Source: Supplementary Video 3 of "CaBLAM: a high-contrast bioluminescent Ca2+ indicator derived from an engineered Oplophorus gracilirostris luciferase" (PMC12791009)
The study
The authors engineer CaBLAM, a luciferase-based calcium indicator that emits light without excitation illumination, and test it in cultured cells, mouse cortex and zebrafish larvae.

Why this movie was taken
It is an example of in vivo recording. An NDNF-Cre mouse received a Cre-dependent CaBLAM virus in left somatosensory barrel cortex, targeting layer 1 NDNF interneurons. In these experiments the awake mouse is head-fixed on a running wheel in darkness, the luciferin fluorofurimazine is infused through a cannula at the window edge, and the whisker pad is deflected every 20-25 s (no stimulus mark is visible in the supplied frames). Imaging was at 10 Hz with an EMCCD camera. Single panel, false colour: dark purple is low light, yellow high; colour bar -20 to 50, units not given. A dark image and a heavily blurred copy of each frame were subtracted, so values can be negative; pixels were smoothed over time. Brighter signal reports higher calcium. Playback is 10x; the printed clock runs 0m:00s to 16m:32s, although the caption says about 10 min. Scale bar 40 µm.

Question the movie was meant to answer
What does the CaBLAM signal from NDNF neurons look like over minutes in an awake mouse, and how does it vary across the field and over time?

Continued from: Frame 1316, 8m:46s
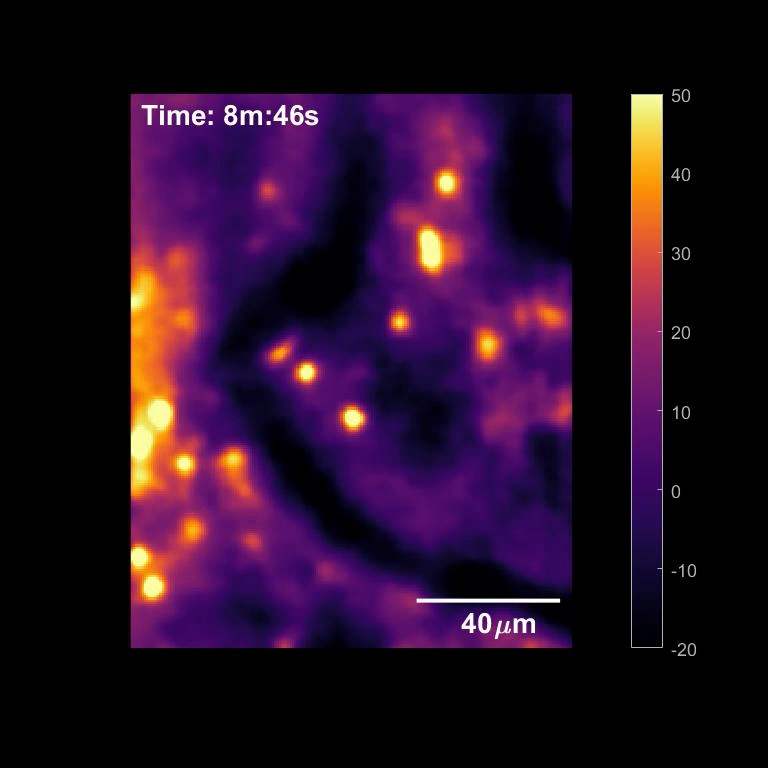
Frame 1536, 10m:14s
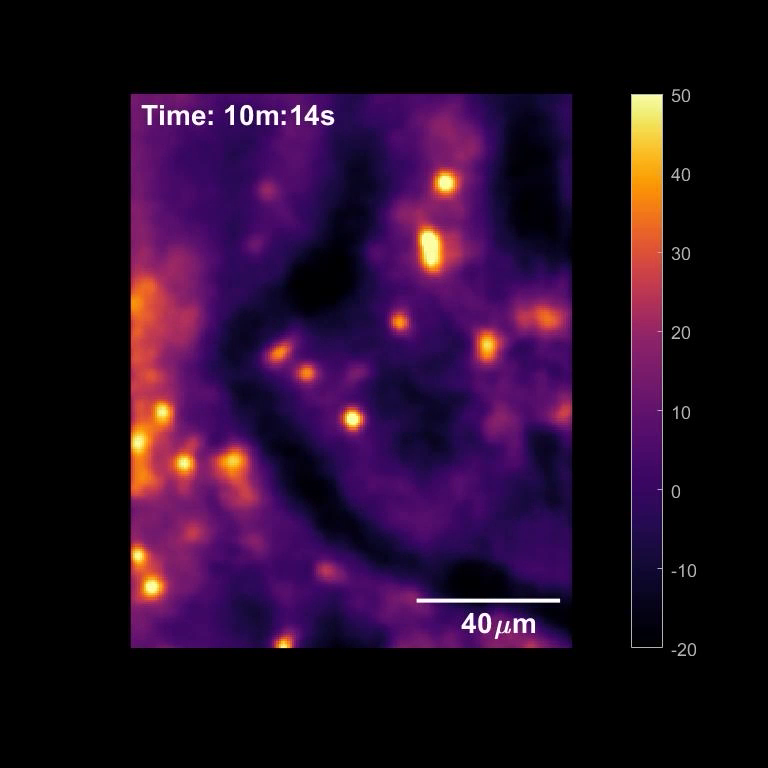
The NDNF population's shared signal stays high to about 9m:32s, with brief shared rises at 9m:04s and 9m:28s, and then sinks slowly. Lower drive could explain the slow part, but so could waning fluorofurimazine or depth drift.

An abrupt shared bout breaks the decline. At 10m:10s the left-edge signal, the focus beside the lower dark band and the elongated focus brighten together, the elongated one from about 36 to 50 in 2 s. By 10m:12s most of this is gone, and the two large left-edge foci fall from well above the ceiling to below it, one of the steepest drops so far. A fall this quick points to firing that stops and calcium that is cleared, not to waning luciferin, though a blood-volume change could contribute.

Local changes continue throughout. The small site beside the left edge is largest at 9m:16s, after dipping at 9m:00s. The elongated focus's neighbour dips to about 44 at 9m:30s, recovers to about 50, then drops to 34 at 10m:12s. A focus at the lower border rises from about 30 at 10m:08s to 48 at 10m:14s, outlasting the shared bout; the rest of the field does not shift with it, so a newly active cell is more likely than movement. The central site and upper foci stay bright.

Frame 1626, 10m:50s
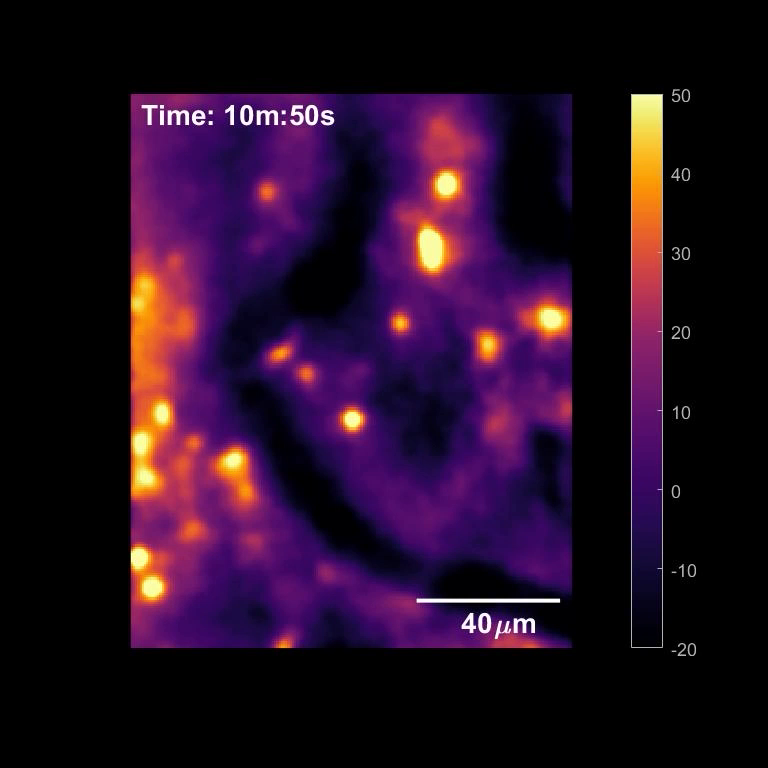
The NDNF population breaks out of its quieter state with a shared bout whose recruitment is staggered, although one recently strong site drops out first. The small site between the left edge and the lower dark band falls from about 50 to near 33 by 10m:26s and is almost lost in the background by 10m:38s. Nearby foci stay sharp, so loss of drive followed by calcium clearance is more likely than a uniform focus change.

Other sites then come in one after another. The right-hand site reaches the ceiling at 10m:44s, the lower-border focus nearly 50 at 10m:46s, the elongated focus 50 at 10m:48s, a site near the right edge over 10m:48s-10m:50s, and the left edge, the upper foci and the focus beside the dark band with its streak by 10m:50s. A single change in blood volume or luciferin supply would hardly arrive in this order, so spreading or separately timed drive fits better, perhaps with renewed arousal.

Participation is again selective: the silenced site regains little and the central site, above the ceiling throughout, barely changes in size. The elongated focus's surge lasts only about 2 s and it is near 39 by 10m:50s. Its neighbour, strongest at 10m:32s, is already fading before that surge begins.

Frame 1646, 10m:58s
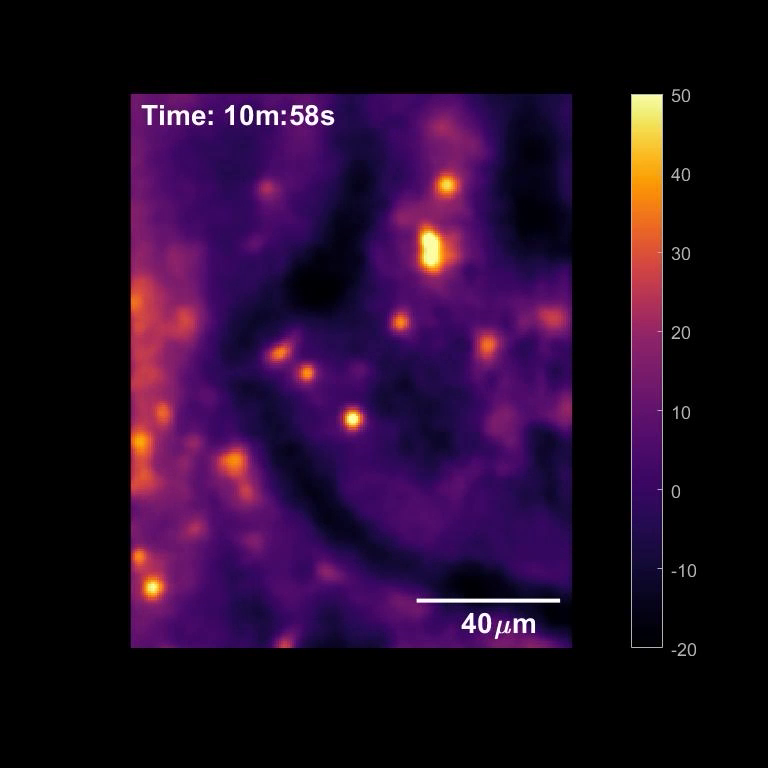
The NDNF population's shared bout ends within about 8 s, probably because common drive falls and cells clear calcium. The decline starts gently, then steepens after 10m:56s, when the left-edge signal, the top focus and the focus beside the lower dark band, with its streak, dim together. A fall this abrupt points to ending activity rather than waning fluorofurimazine, though a blood-volume change could contribute. The dark bands again become shallower with it, as expected from the blurred subtraction.

Local calcium does not all follow. The right-edge site, last to surge, is already dropping by 10m:52s and reaches about 25, so its burst was brief. The central site stays near 50. The elongated focus peaks around 10m:54s-10m:56s while its neighbour also rises slightly and then holds, so their timing is not opposed here. As the large upper focus shrinks, it shows two lobes, supporting at least two compartments or cells merged above the display ceiling.

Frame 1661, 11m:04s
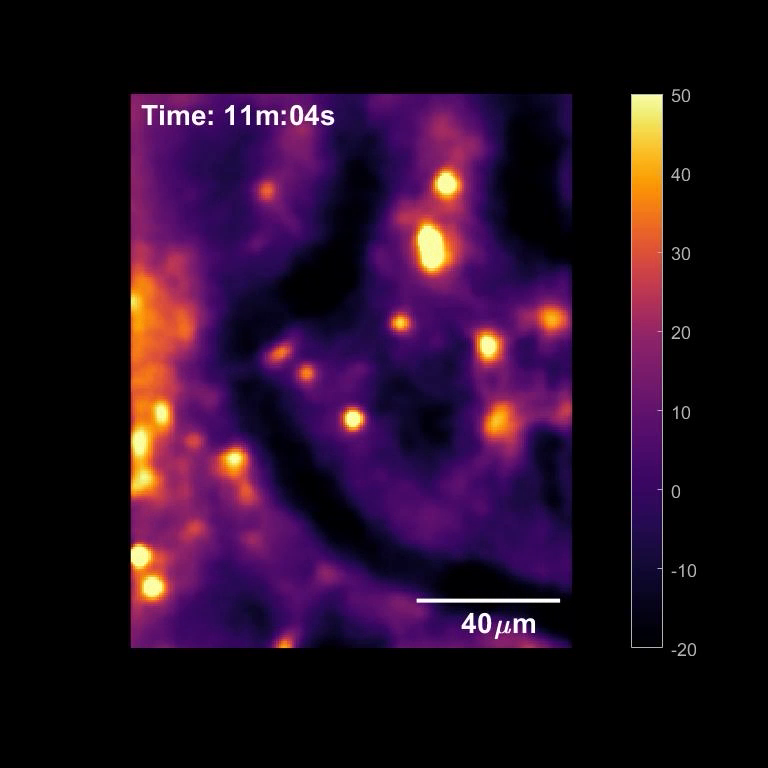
The NDNF population fires what is probably a second shared calcium bout, only seconds after the last one ended. Light output barely changes until 11m:00s, starts climbing by 11m:02s and rises most steeply by 11m:04s, when the left-edge cluster, the lower-left foci, the top focus and the focus beside the lower dark band reach or approach the ceiling. The two bouts began roughly 10-18 s apart, less than the 20-25 s stimulus interval, so successive whisker deflections alone would not explain both. Fluctuating arousal or movement is a better guess, though blood volume could contribute.

Recruitment spreads differently this time. The right-hand site exceeds 50, and a site about 20 µm below it jumps from under 20 to about 40, mostly in the last 2 s. The right-edge site recovers only to about 40. The silenced small site regains a little signal. The elongated focus instead peaks near 11m:02s and dims as others surge, while its neighbour stays flat, so these two probably receive different drive.

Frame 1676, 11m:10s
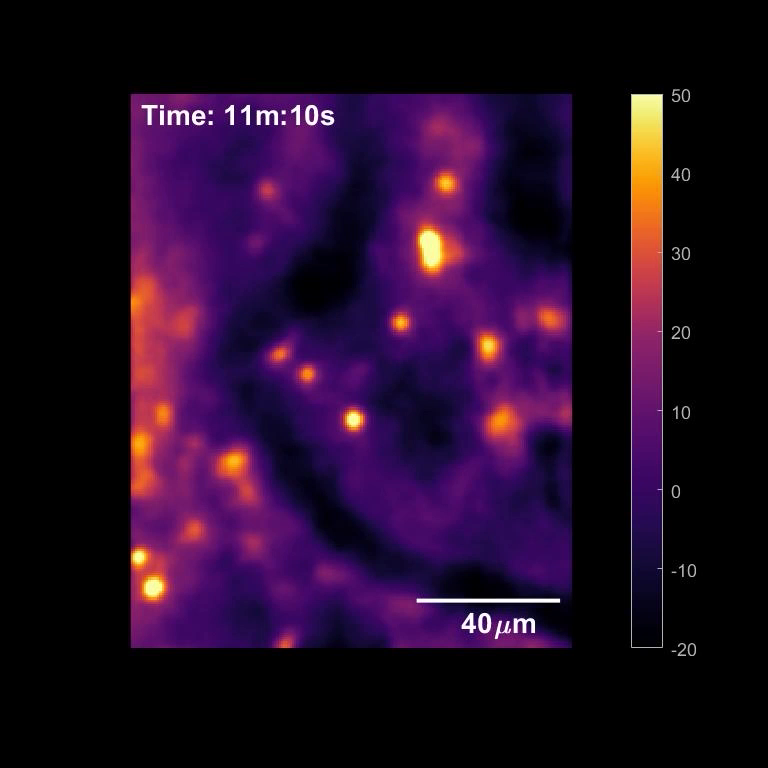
The NDNF population's second bout is already ending, and calcium probably falls in a staggered order rather than all at once. The two upper compact foci at the left edge drop below the ceiling within 2 s of 11m:04s and reach about 35-40 by 11m:10s, with the diffuse signal around them fading too. The top focus stays near or above the ceiling until 11m:08s, then drops to about 40. The right-edge site, weakly recruited earlier, still climbs slightly to 11m:08s before falling to about 33. A single change in blood volume or luciferin supply would not easily produce these different delays; cells that stop firing, or clear calcium, at different times fit better, although temporal smoothing blurs the exact order.

Other sites barely join the decline. The central site stays near the ceiling, the site below the right-hand one holds near 40, and the elongated focus's neighbour gains slightly, so local drive probably outlasts the shared bout.

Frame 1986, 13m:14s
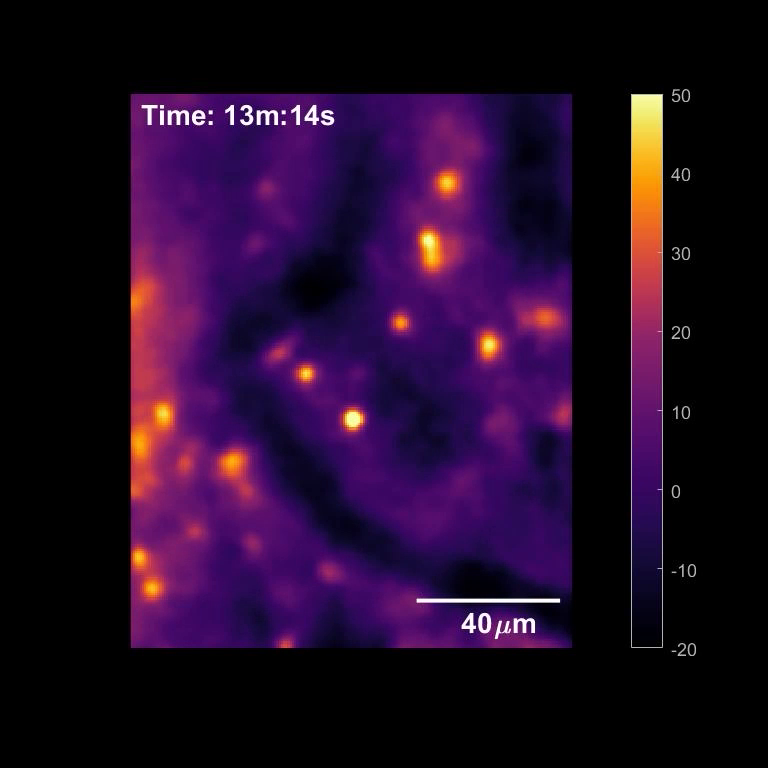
The NDNF population settles into a lower, fluctuating state after its paired bouts. The fall continues for a few seconds: the site below the right-hand one drops from near 40 to background by 11m:14s, and the diffuse left-edge signal reaches its low at the same time, so that site's calcium outlasted the shared bout only briefly. The merged upper focus separates into two lobes again, and the lower-left foci fall below the ceiling, as expected if drive weakens, though waning luciferin could contribute.

Shared rises still come, but they are weaker and brief. The clearest are at 11m:54s and 12m:32s, when the focus at the left edge exceeds the ceiling and the small intermittent site beside it brightens partly, to about 32 and 35. That site is therefore not lost, and may share input with the focus. The right-hand site keeps surging to 50 on its own schedule, and the lower-border focus has isolated flares at 11m:24s and 11m:42s, each over within about 2 s. Such short local events look like calcium transients in single cells or processes.

The elongated focus touches about 38 at 12m:16s and 35 at 12m:32s and then fades to about 25, as its neighbour stays in the 40s and the central site remains saturated. Local drive probably persists beneath the weaker common signal.

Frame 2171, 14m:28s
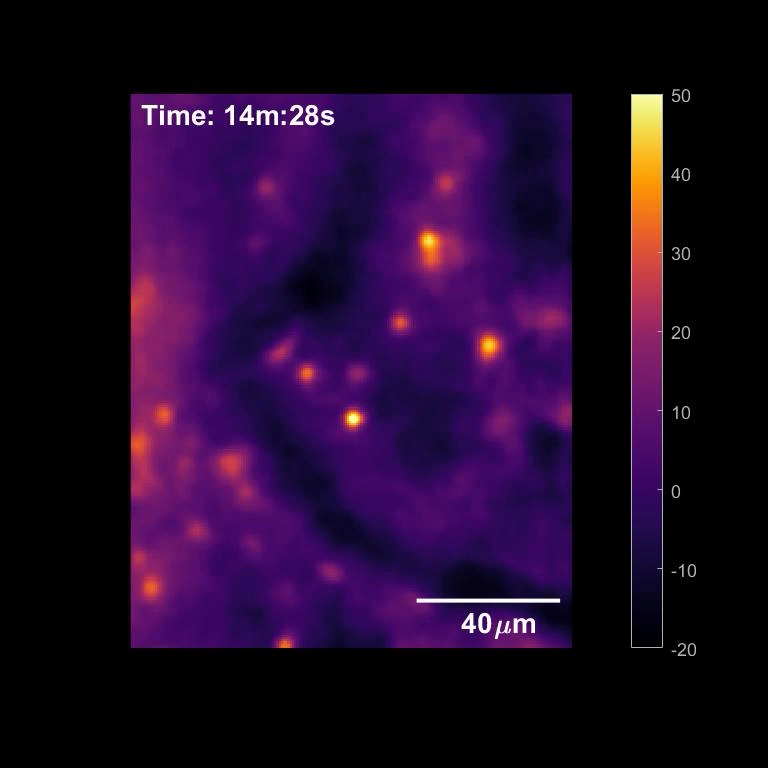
The NDNF population's overall light output sinks further, but brief shared bouts and local calcium transients punctuate it. Left-edge signal and several foci rise at 13m:30s. At 13m:54s a second bout lifts the focus beside the lower dark band from about 35 to 48 and the right-edge site to 50, with the lower-left and lower-border sites joining in; the band focus and left edge are back down within 2 s. Waning fluorofurimazine probably helps lower the baseline, but neither the speed nor the reversals fit it, so common drive still reaches these cells.

Local timing remains distinct. The elongated focus's neighbour peaks at the ceiling at 13m:30s and again over 13m:36s-13m:42s, then falls to about 34 by 13m:48s. The left-edge focus instead is dim near 38 at 13m:38s, exceeds 50 at 13m:52s, and is near 32 by 14m:28s; the intermittent small site beside it follows the same course, strengthening the case for shared input. The two upper lobes also diverge, the upper staying above the ceiling as the lower weakens, as expected for separate cells or compartments.

Late in the interval the right-edge site bursts to 50 at 14m:20s and is near 30 by 14m:24s, when a faint spot just above the central site flares from about 14 to 28 and starts to fade. Such short events look like transients, not slow depth drift. By 14m:28s the left-edge signal and top focus are dim.

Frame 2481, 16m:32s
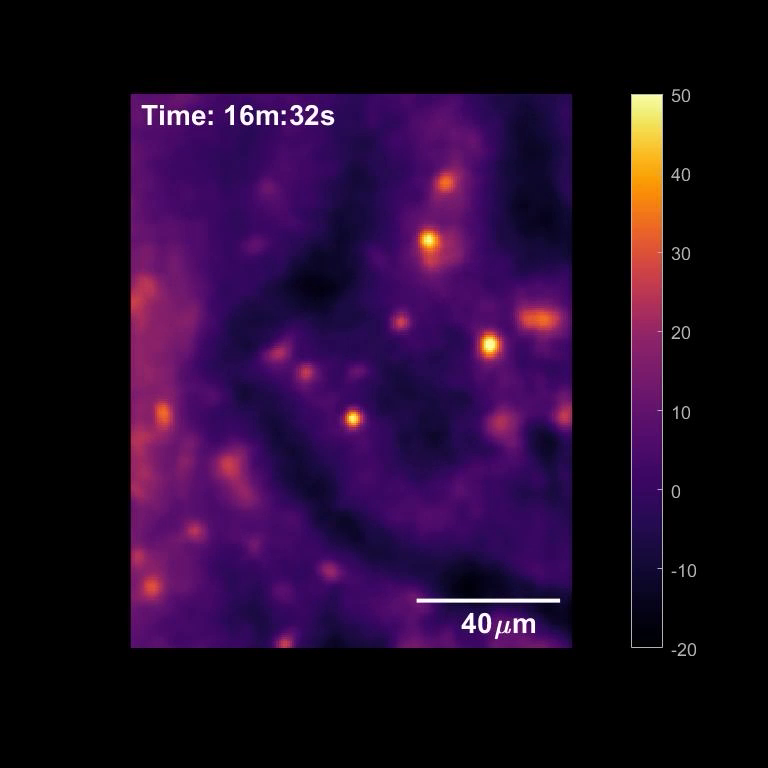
The NDNF population ends the recording in its low, uneven state, with only faint shared rises, near 15m:02s and 15m:28s, yet individual cells or compartments probably still have calcium transients. The left-edge focus jumps to 50 at 14m:32s and is near 30 by 14m:36s, when the lower-border focus flares to 47 and is itself near 27 by 14m:40s. The upper lobe of the paired focus exceeds the ceiling in short episodes between 15m:14s and 15m:30s, sinks below 40 by 16m:12s, then returns to about 50. The right-edge site rises and falls repeatedly between about 25 and 38, so its drive is intermittent.

From 16m:16s the right-hand site surges to 50 three times, the last at 16m:32s, with dips towards 40 between. Over the same period the central site, saturated for minutes, drops to about 43 at 16m:30s and recovers only partly. The elongated focus's neighbour, about 42 at 16m:10s, falls to near 25. Waning fluorofurimazine may lower overall output but cannot explain these opposite changes; separate inputs fit better, though depth shifts could contribute.

The lower-border focus has one more flare at 15m:26s and then weakens, while the faint spot above the central site stays near background, so neither has been lastingly recruited.

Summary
NDNF interneurons in layer 1 admit calcium when they fire; CaBLAM binds it and emits more light as it oxidises fluorofurimazine. In other work these GABAergic cells inhibit pyramidal-cell apical dendrites and receive many long-range and cholinergic inputs [PMC6226614], and the activity of layer 1 neurogliaform cells, most of which express NDNF, follows running [PMC11247929].

At 0m:00s only a few compact foci stood out. One showed two probable local transients, at 4 s and 12 s, then most sites ramped up over the first minute, perhaps helped by luciferin delivery. Shared bouts followed, clearest at 2m:32s, 3m:32s, 3m:46s, 5m:08s-5m:18s (the strongest), 6m:10s-6m:16s, 7m:24s, 10m:10s, 10m:50s and 11m:04s; several rose or fell within 2-4 s, which suggests common drive such as arousal. Individual sites kept their own timing and joined different bouts. Overall output was highest near 8-9 min and sank later, probably through waning luciferin and weaker drive, yet weaker shared bouts recurred at 11m:54s, 12m:32s and 13m:54s, and the right-hand site still exceeded 50 at 16m:32s. Calcium therefore probably varied locally on top of common fluctuations and a slow rise and decline in light output.

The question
The movie answers this partly. CaBLAM light from NDNF neurons and their processes fluctuates over seconds to minutes, with shared bouts, site-specific transients and slow changes. Across the field, sites differ in brightness and timing: 3m:02s, 6m:42s, 10m:58s and 16m:32s show different bright sets, and 5m:08s-5m:18s and 10m:44s-10m:50s show sites joining a bout one after another. The falls at 10m:12s and 10m:58s and the rises at 6m:14s and 11m:04s show how fast the shared signal changes.

The movie does not separate calcium cleanly from luciferin supply, blood volume or depth shifts; sideways tissue movement was too small to explain the changes. Saturation hides peaks, smoothing blurs onsets, and no stimulus mark permits a test of whisker responses. The shared signal shows no clear 20-25 s rhythm, so a response as large as the main bouts probably did not follow every deflection; smaller responses cannot be excluded. The clock also disagrees with the caption, so absolute durations are uncertain.

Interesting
1. The brightest sites shift over minutes. The upper-left focus falls from about 50 to background, and the left-edge foci and the focus beside the lower dark band weaken, while the central and right-hand sites gain and hold. Different cells may be engaged over time; confidence is low to moderate because depth could drift. Co-expressing a calcium-insensitive red reporter and imaging several depths would test this.

2. The elongated focus and its neighbour, under 10 µm apart, behave as independent sites. Some episodes look opposed (6m:00s-6m:10s), but over the recording their rapid fluctuations are uncorrelated, neither opposed nor shared, while the left-edge focus and the small site beside it clearly rise and fall together. Separate input to close neighbours is moderately secure; mutual inhibition is not supported. Unsaturated imaging of identified somata and paired recordings would show which sites belong to one cell and which share input.

3. Shared bouts recur irregularly, and pairs peak only 6-14 s apart (3m:32s and 3m:46s, 6m:10s and 6m:16s, 10m:50s and 11m:04s), faster than the stimulus interval. Arousal or running could drive them; in other work electrical coupling also promotes synchronous firing of layer 1 interneurons [PMC4987578]. Confidence is moderate. Recording pupil, wheel speed and stimulus times, with a calcium-insensitive luciferase control, would separate these from haemodynamic effects.

